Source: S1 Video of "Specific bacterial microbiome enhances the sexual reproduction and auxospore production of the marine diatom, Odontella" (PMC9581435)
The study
The authors grow Odontella sp., a polar-centric planktonic diatom isolated at Santa Cruz Wharf, California, without bacteria or with one of six marine bacterial isolates, and count vegetative cells, sexual cells and auxospores by light microscopy. They also measure bacterial secretion of the plant hormone indole acetic acid and survey bacteria in cultures and seawater.

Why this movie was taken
It is part of the basic description of the reproductive stages and accompanies the figure panel of a spermatogonium (a cell producing sperm), in which the authors identify spermatocytes and a sperm cell. It appears to be a transmitted-light colour view of part of one elongated cell, in a single panel. No fluorescent marker or stain is mentioned for it; colours appear to be those of the unlabelled specimen. The culture treatment, frame interval, playback speed and scale are not stated, and no clock or scale bar is visible in the frames supplied. The paper gives Odontella cell size as 60–110 µm. About half of the file's frames are duplicates.

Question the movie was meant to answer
Is there any movement in or around this cell, and if so, of what, where and of what kind?

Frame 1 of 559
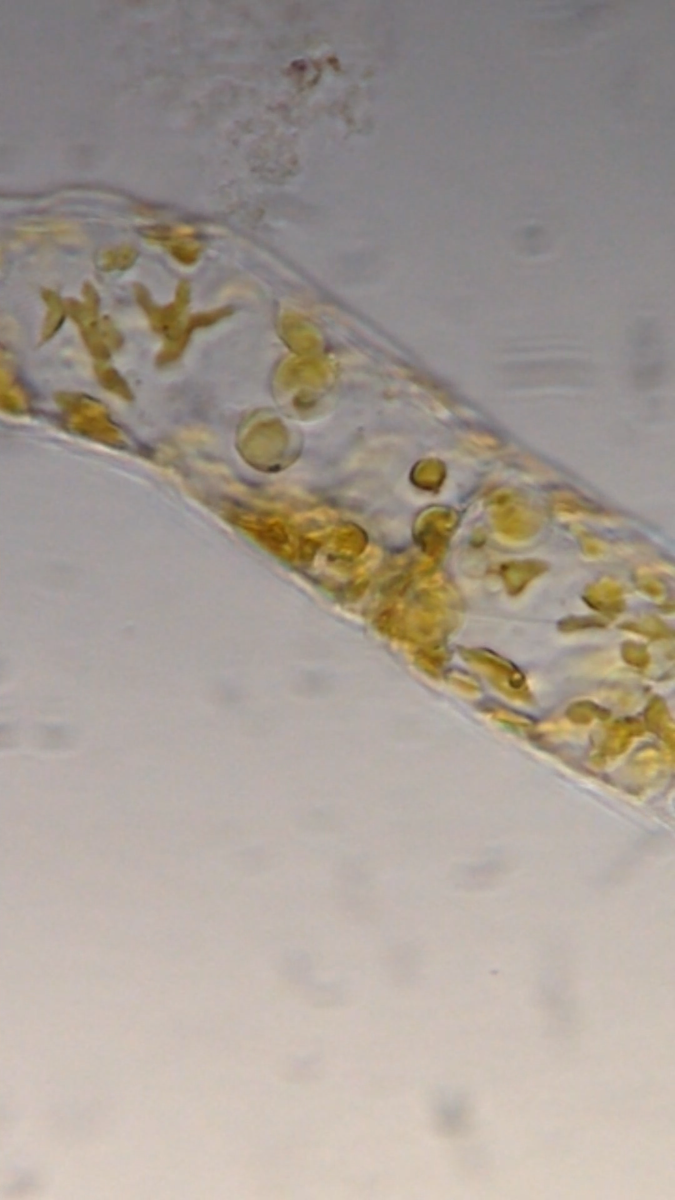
This diatom cell lives inside a rigid silica wall, usually with a thin layer of cytoplasm around a large vacuole and plastids that photosynthesise using chlorophyll and fucoxanthin. Diatom lineages generally shrink as they divide, and sex restores their size. In other centric diatoms, a spermatogonium produces spermatocytes, whose meiosis yields small sperm with one flagellum; a sperm fertilises an egg, and the zygote swells into an auxospore. The wider study asks whether bacteria alter this cycle; this movie asks what moves in or around one cell the authors identify as a spermatogonium.

The wall in view still encloses the contents, but the plastids are no longer evenly spread. Some are branched or spindle-shaped and lie apart in the clear interior, while others crowd against one side. Among them sit round bodies, several with pigmented material inside a clear rim. These may be the authors' spermatocytes, but the pigment leaves another choice: in Biddulphia the plastids go into residual bodies and the spermatocytes are colourless (PMC9447881). Swollen plastids or vesicles in a deteriorating cell could also look similar. Natural pigment supplies most of the contrast, and neither nuclei nor flagella can be resolved, so meiotic stage and sperm identity remain open. One frame cannot show motion; swimming, cytoplasmic streaming and Brownian jiggling must be told apart by how bodies move next.

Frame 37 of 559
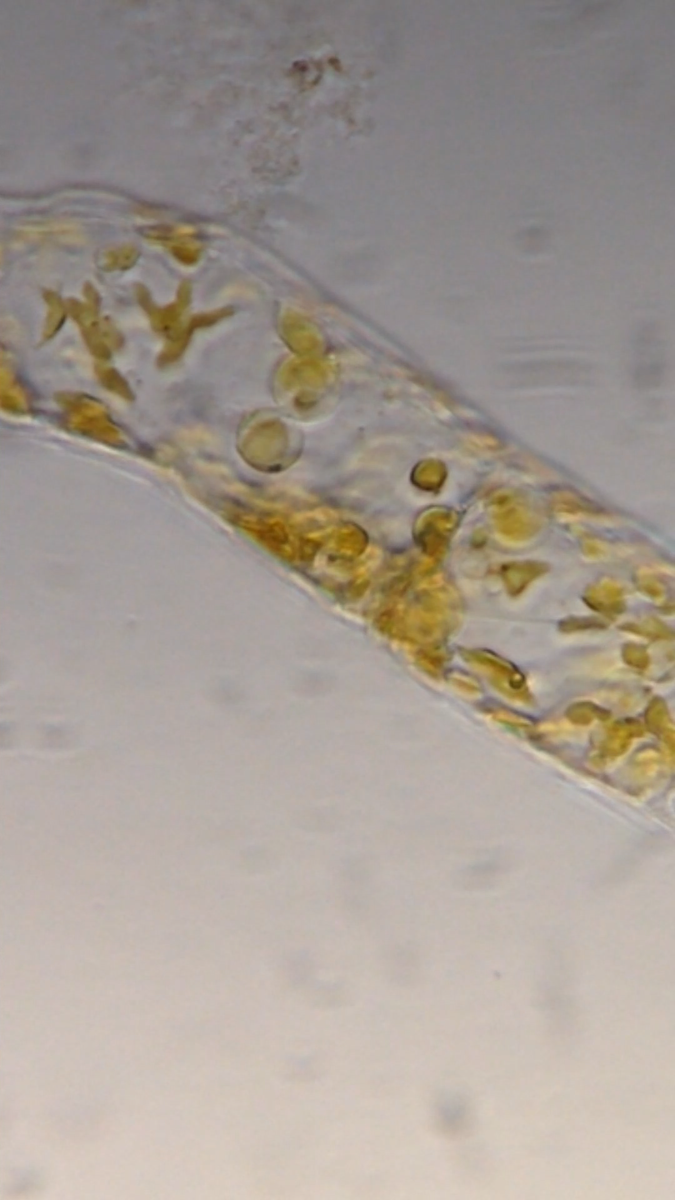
The cell's contents hold their places over this interval, with no plastid or round body travelling, turning or changing shape. The branched plastids keep the same orientation and spacing even where they seem to lie free in the clear interior, so nothing here shows streaming or a swimming sperm. Bodies this large would show little Brownian motion anyway, and the elapsed time is unknown, so slow transport could be missed.

Some contents may be tethered. A fine, straight line runs from the crowded plastid mass across the clear space toward a rod-shaped plastid, and it persists throughout. It is probably a strand of cytoplasm crossing the vacuole; in other diatoms such strands contain actin and carry organelles. A flagellum is another possibility, but the line shows no beating. The stillness fits spermatocytes that have not yet released motile sperm, but it fits an inactive or deteriorating cell equally well.

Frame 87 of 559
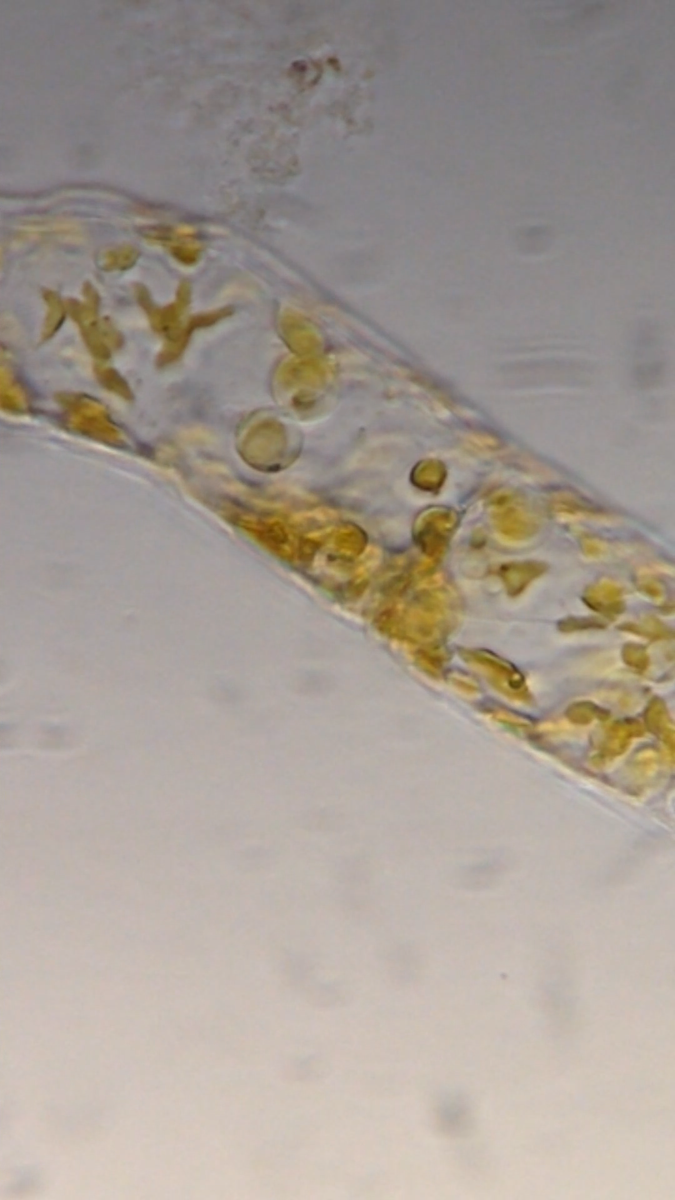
The contents of the cell still stay in place. The branched plastids keep their spacing, and the crowded mass, the spindle-shaped plastid beside it and the rounded bodies neither travel nor clearly change shape. The fine line across the clear space also stays straight and in the same position. That weakens the idea of a beating flagellum and favours a cytoplasmic strand, although a motionless flagellum would look the same.

One clear-rimmed round body, lying apart from the mass, shows a slight change along its rim. It might be wobbling within its space, but the change is too small to call swimming or rotation.

Outside the wall, a tiny particle in the medium shifts slightly relative to the stationary cell. Brownian motion or slight fluid drift would explain this; it could be a bacterium or debris, and nothing shows that it is a sperm. So far, sustained streaming and sperm release are both absent.

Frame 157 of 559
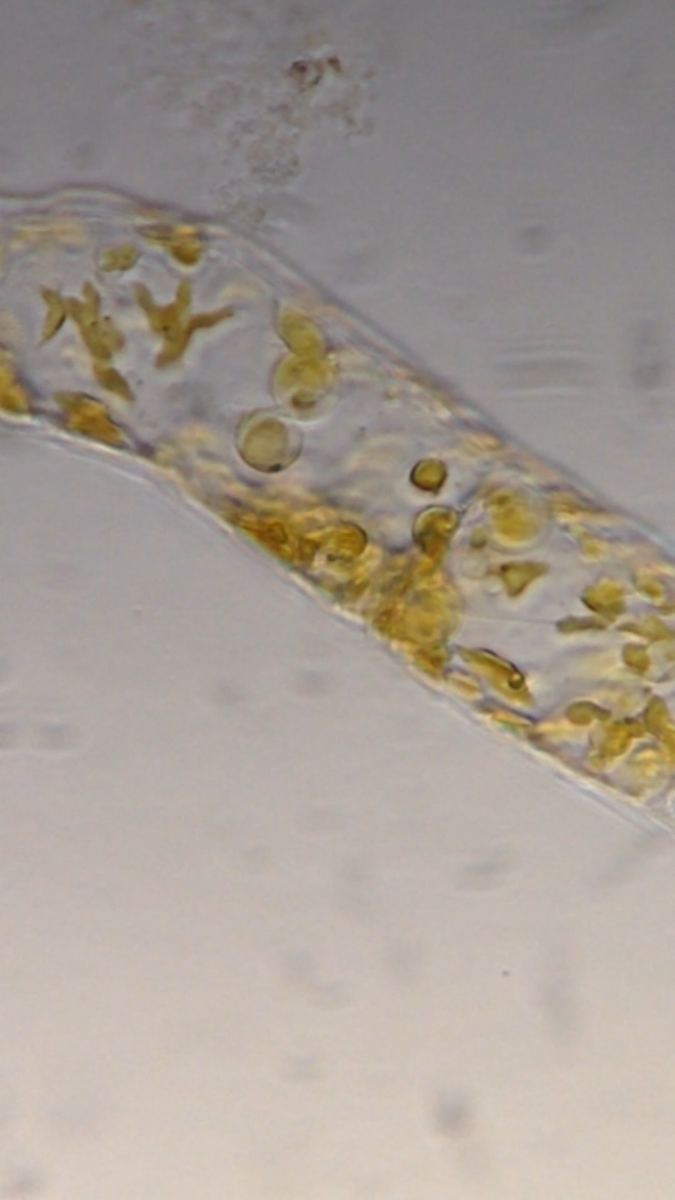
The cell shows no fast movement inside, but its clear-rimmed round body, lying apart from the plastid mass, is probably not quite fixed. Its pigmented content seems to turn a little, so that the clear gap beside it swings away from the paired round bodies. The dark granule at the lower rim moves by no more than about 2% of the body's diameter and does not jiggle more than a spot on a stationary plastid does. The slight rim change noted earlier therefore fits a small turn or wobble of the content better than a particle loose in the fluid under the membrane. A beating flagellum would be expected to rock the body faster than this.

The branched plastids and the fine line across the clear space keep their positions, so streaming remains undetected. No sperm is seen leaving. In the medium, a faint speck near the wall wanders toward the cell by a small irregular path, as Brownian motion or slight drift would carry it; it makes no swimming run.

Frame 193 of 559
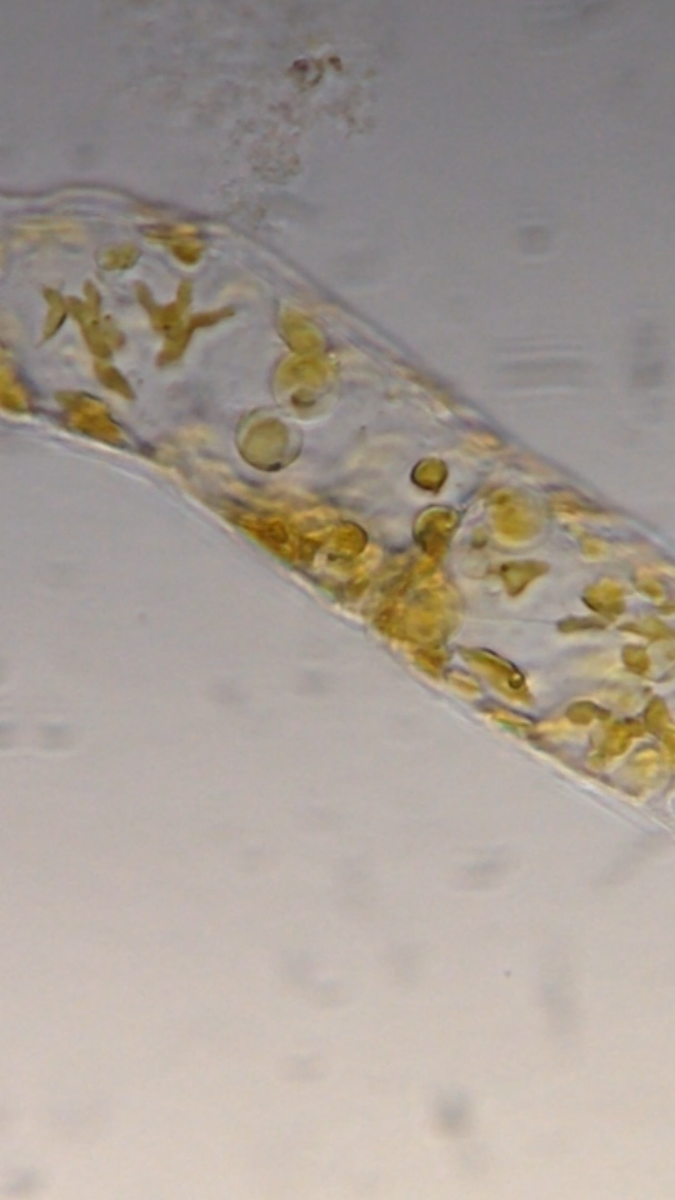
Two of the cell's rounded bodies are shifting very slowly, while the plastids between and around them hold still. In the lower of the paired round bodies, the dark pigment at the end nearest the clear-rimmed body has slid, since the start, about 5% of that body's diameter toward the branched plastids, although the outline barely moves. The clear-rimmed body has itself crept about 2% of its diameter away from the crowded plastids. Movement this slow and small could come from gentle flow or Brownian turning of loosely held bodies; active transport cannot be excluded.

The granule at the lower rim of the clear-rimmed body is not jiggling. It stays in place to within about 1% of the body's diameter, so it is probably attached or tightly confined, and nothing suggests a beating flagellum. The branched plastids and the crowded mass keep their positions, so there is no streaming through the cell. Outside the wall, the tiny particles shift only slightly, consistent with Brownian motion or drift, and no sperm emerges.

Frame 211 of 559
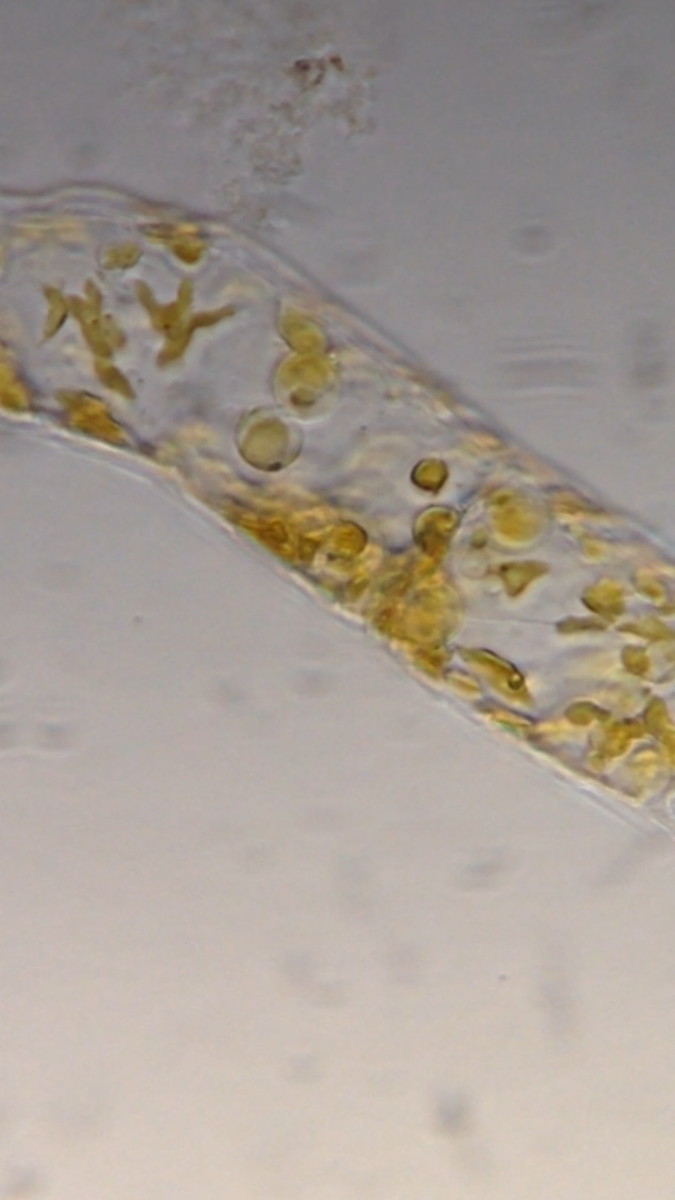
The cell again shows no transport through its interior, and the granule of the clear-rimmed body rests at its place on the lower rim. It neither travels nor jiggles measurably, which favours attachment or tight confinement over a loose particle in fluid. Sustained circulation within the body, or a vigorously swimming cell trapped inside it, looks unlikely, though a weak or intermittent flagellum could still be missed.

The pigment crescent in the lower paired body slides a little farther toward the branched plastids, continuing its slow shift. The branched plastids and the fine line stay put, so the movement belongs to that one body and is not streaming. No sperm is seen leaving.

In the medium, the tiny particle noted before creeps a little farther from the cell, and a second speck nearer the wall shifts by a similar small amount in roughly the same direction. Shared movement would suggest gentle fluid drift and not swimming, but two small displacements are thin evidence.

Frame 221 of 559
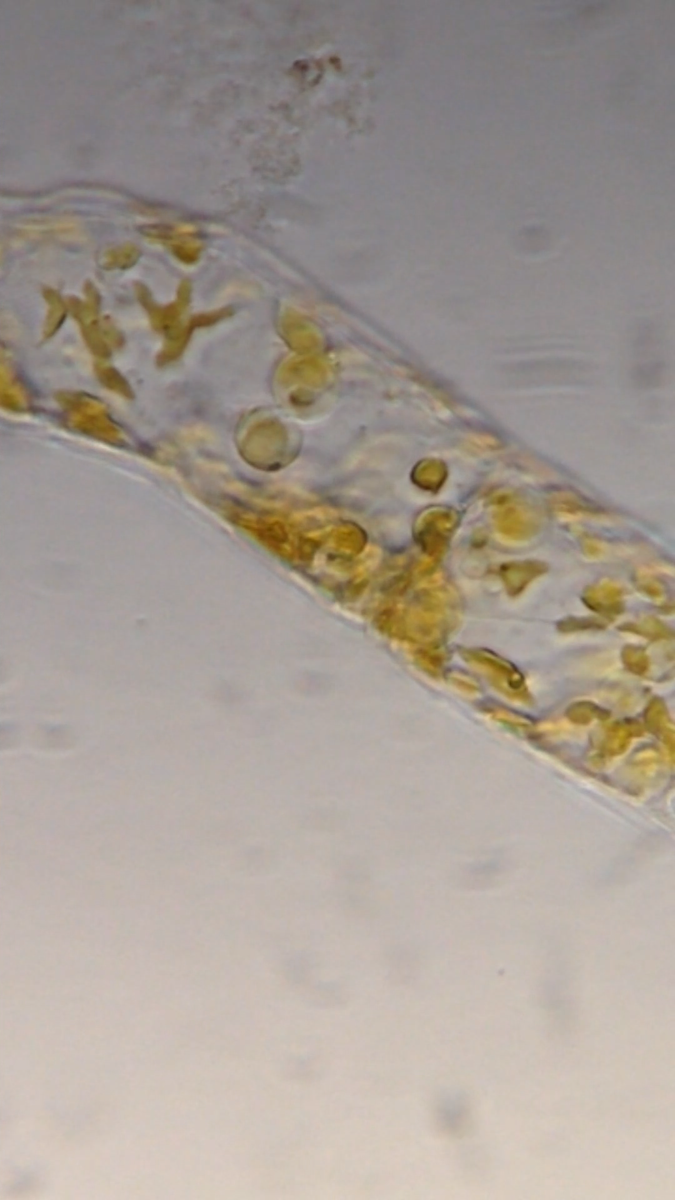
The cell stays quiet over this very short interval, apart from the pigment crescent in the lower paired body, which edges on toward the branched plastids. The granule at the lower rim of the clear-rimmed body does not move, and the content beside it turns too little to be sure of. A beating flagellum would be expected to rock the body or sweep along it, and neither is seen. The branched plastids and the fine line keep their places.

In the medium, the speck nearer the wall creeps slightly one way while the more distant one shifts roughly the opposite way. This weakens my earlier suggestion of shared drift and favours independent Brownian motion, although the shifts are tiny. Neither speck swims with direction, and no sperm is seen emerging.

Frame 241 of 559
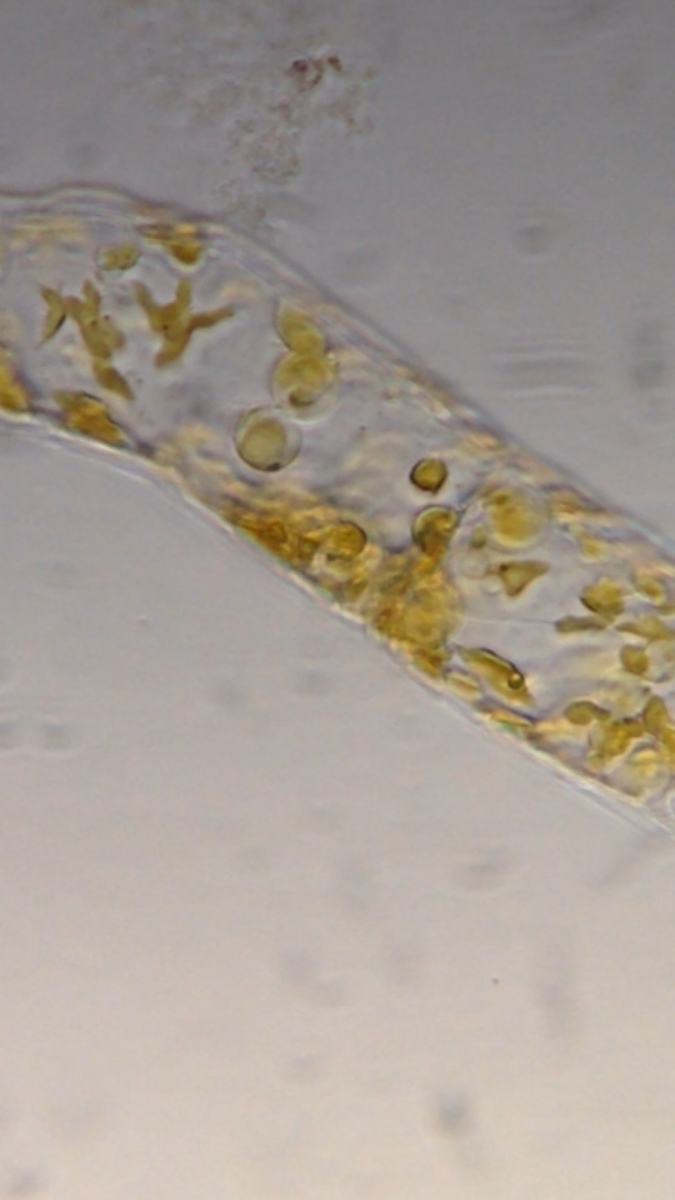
The clear-rimmed body turns back the way it came. Its content had turned slightly so that the clear gap swung away from the paired round bodies; the gap now begins to come round toward them by a few degrees. The body itself hardly travels. The granule on the lower rim stays where it was and does not follow the turn, so either the content turns within an envelope that holds the granule, or the body rolls about an axis that passes near it. A reversal is what rotational Brownian motion or a gentle, changing flow would give; a beating flagellum should drive something faster.

The pigment crescent of the lower paired body has paused. The branched plastids and the fine line stay put, so the cell again shows no detectable streaming or sperm release.

In the medium, the more distant speck creeps farther from the cell while the one near the wall moves less. Brownian motion or slight local drift explains this without swimming.

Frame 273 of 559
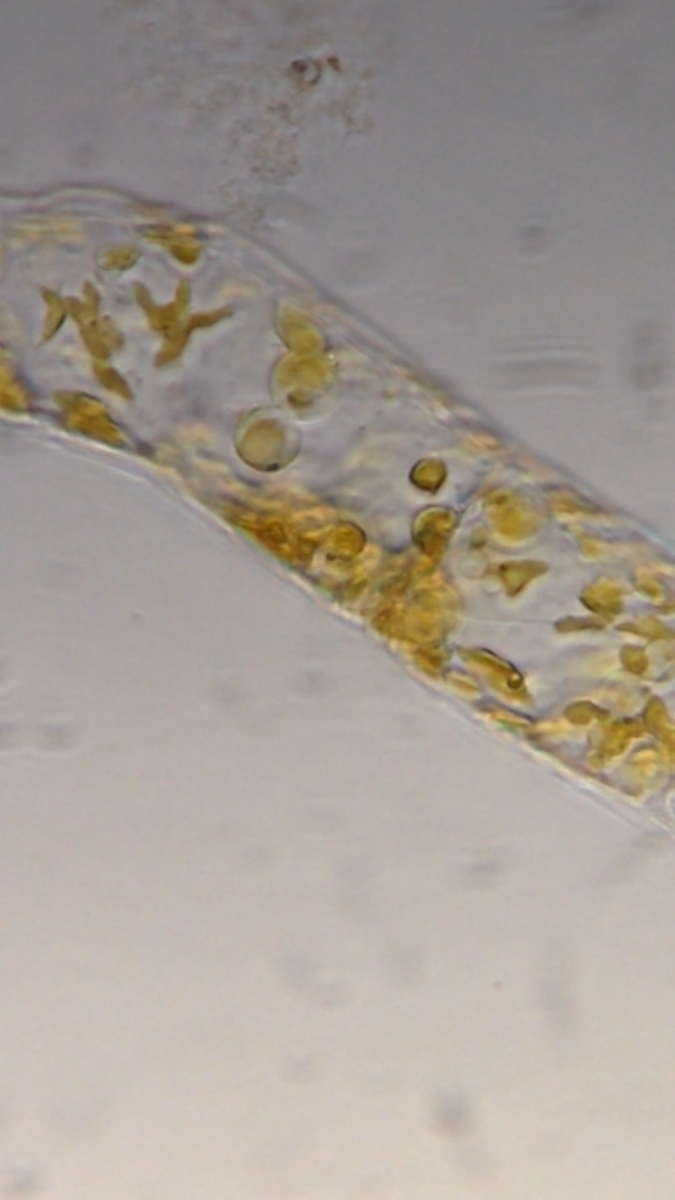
The clear-rimmed body stays almost in place while its content turns on, very slightly, in the new direction, and nothing else in the interior changes quickly. The granule keeps its spot at the lower rim without flicker beyond what a stationary plastid shows, so it looks attached or wedged. A weak flagellum still cannot be excluded, but there is no movement that requires one.

The pigment crescent in the lower paired body shifts a trace farther toward the branched plastids. The branched plastids and the fine line keep their positions, so streaming and sperm release remain undetected.

In the medium, the speck nearer the wall now creeps roughly parallel to the wall, while the distant speck moves less, reversing which one moved more in the last interval. Such unequal, slow movement fits independent Brownian motion better than a shared current, and neither speck swims.

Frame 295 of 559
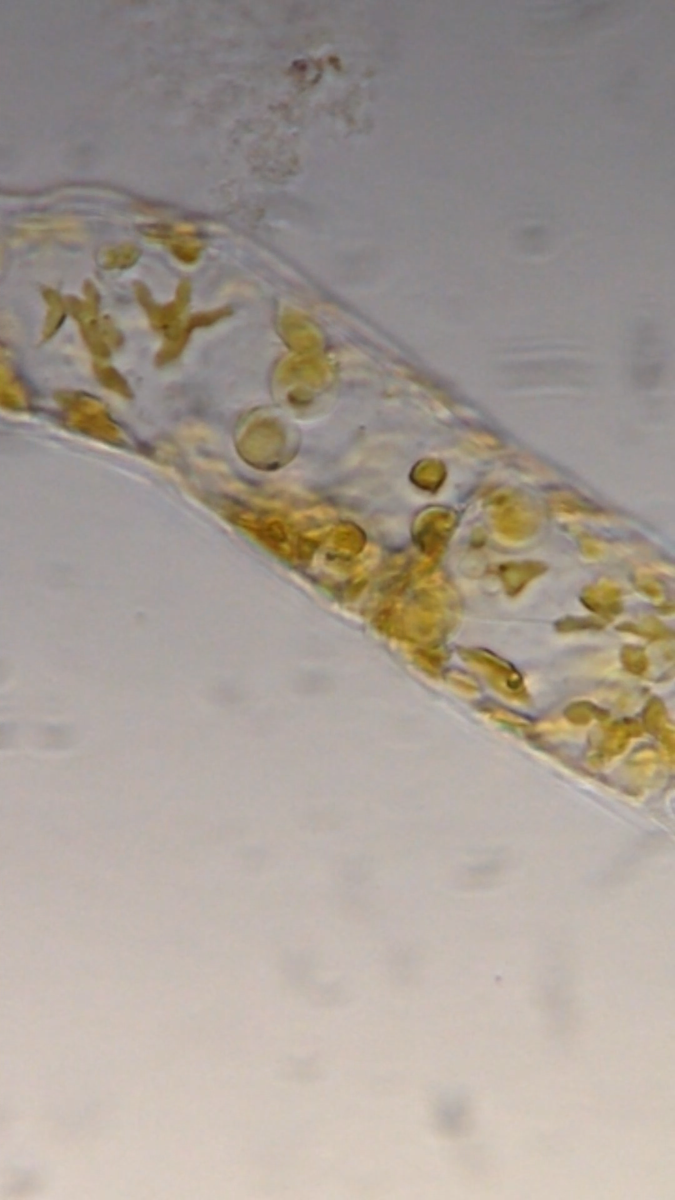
The clear-rimmed body resumes a very slow creep away from the crowded plastids, toward the side of the branched plastids, while its neighbours hold. The step is under 1% of its diameter, close to the limit of detection, and the content hardly turns. The granule keeps its place at the lower rim and is carried along with the body. The pigment crescent in the lower paired body has by now shifted about 8% of that body's diameter since the start.

A tiny speck lies in the clear interior between the clear-rimmed body and the small dense round body. It stays in place, so it is probably a granule held by cytoplasm or lying against a surface and not carried by a stream. The plastids and the fine line keep their positions, so streaming and sperm release remain undetected.

In the medium, the distant speck edges back toward the cell after creeping away earlier. That reversal supports Brownian motion over steady drift, although the shifts remain tiny.

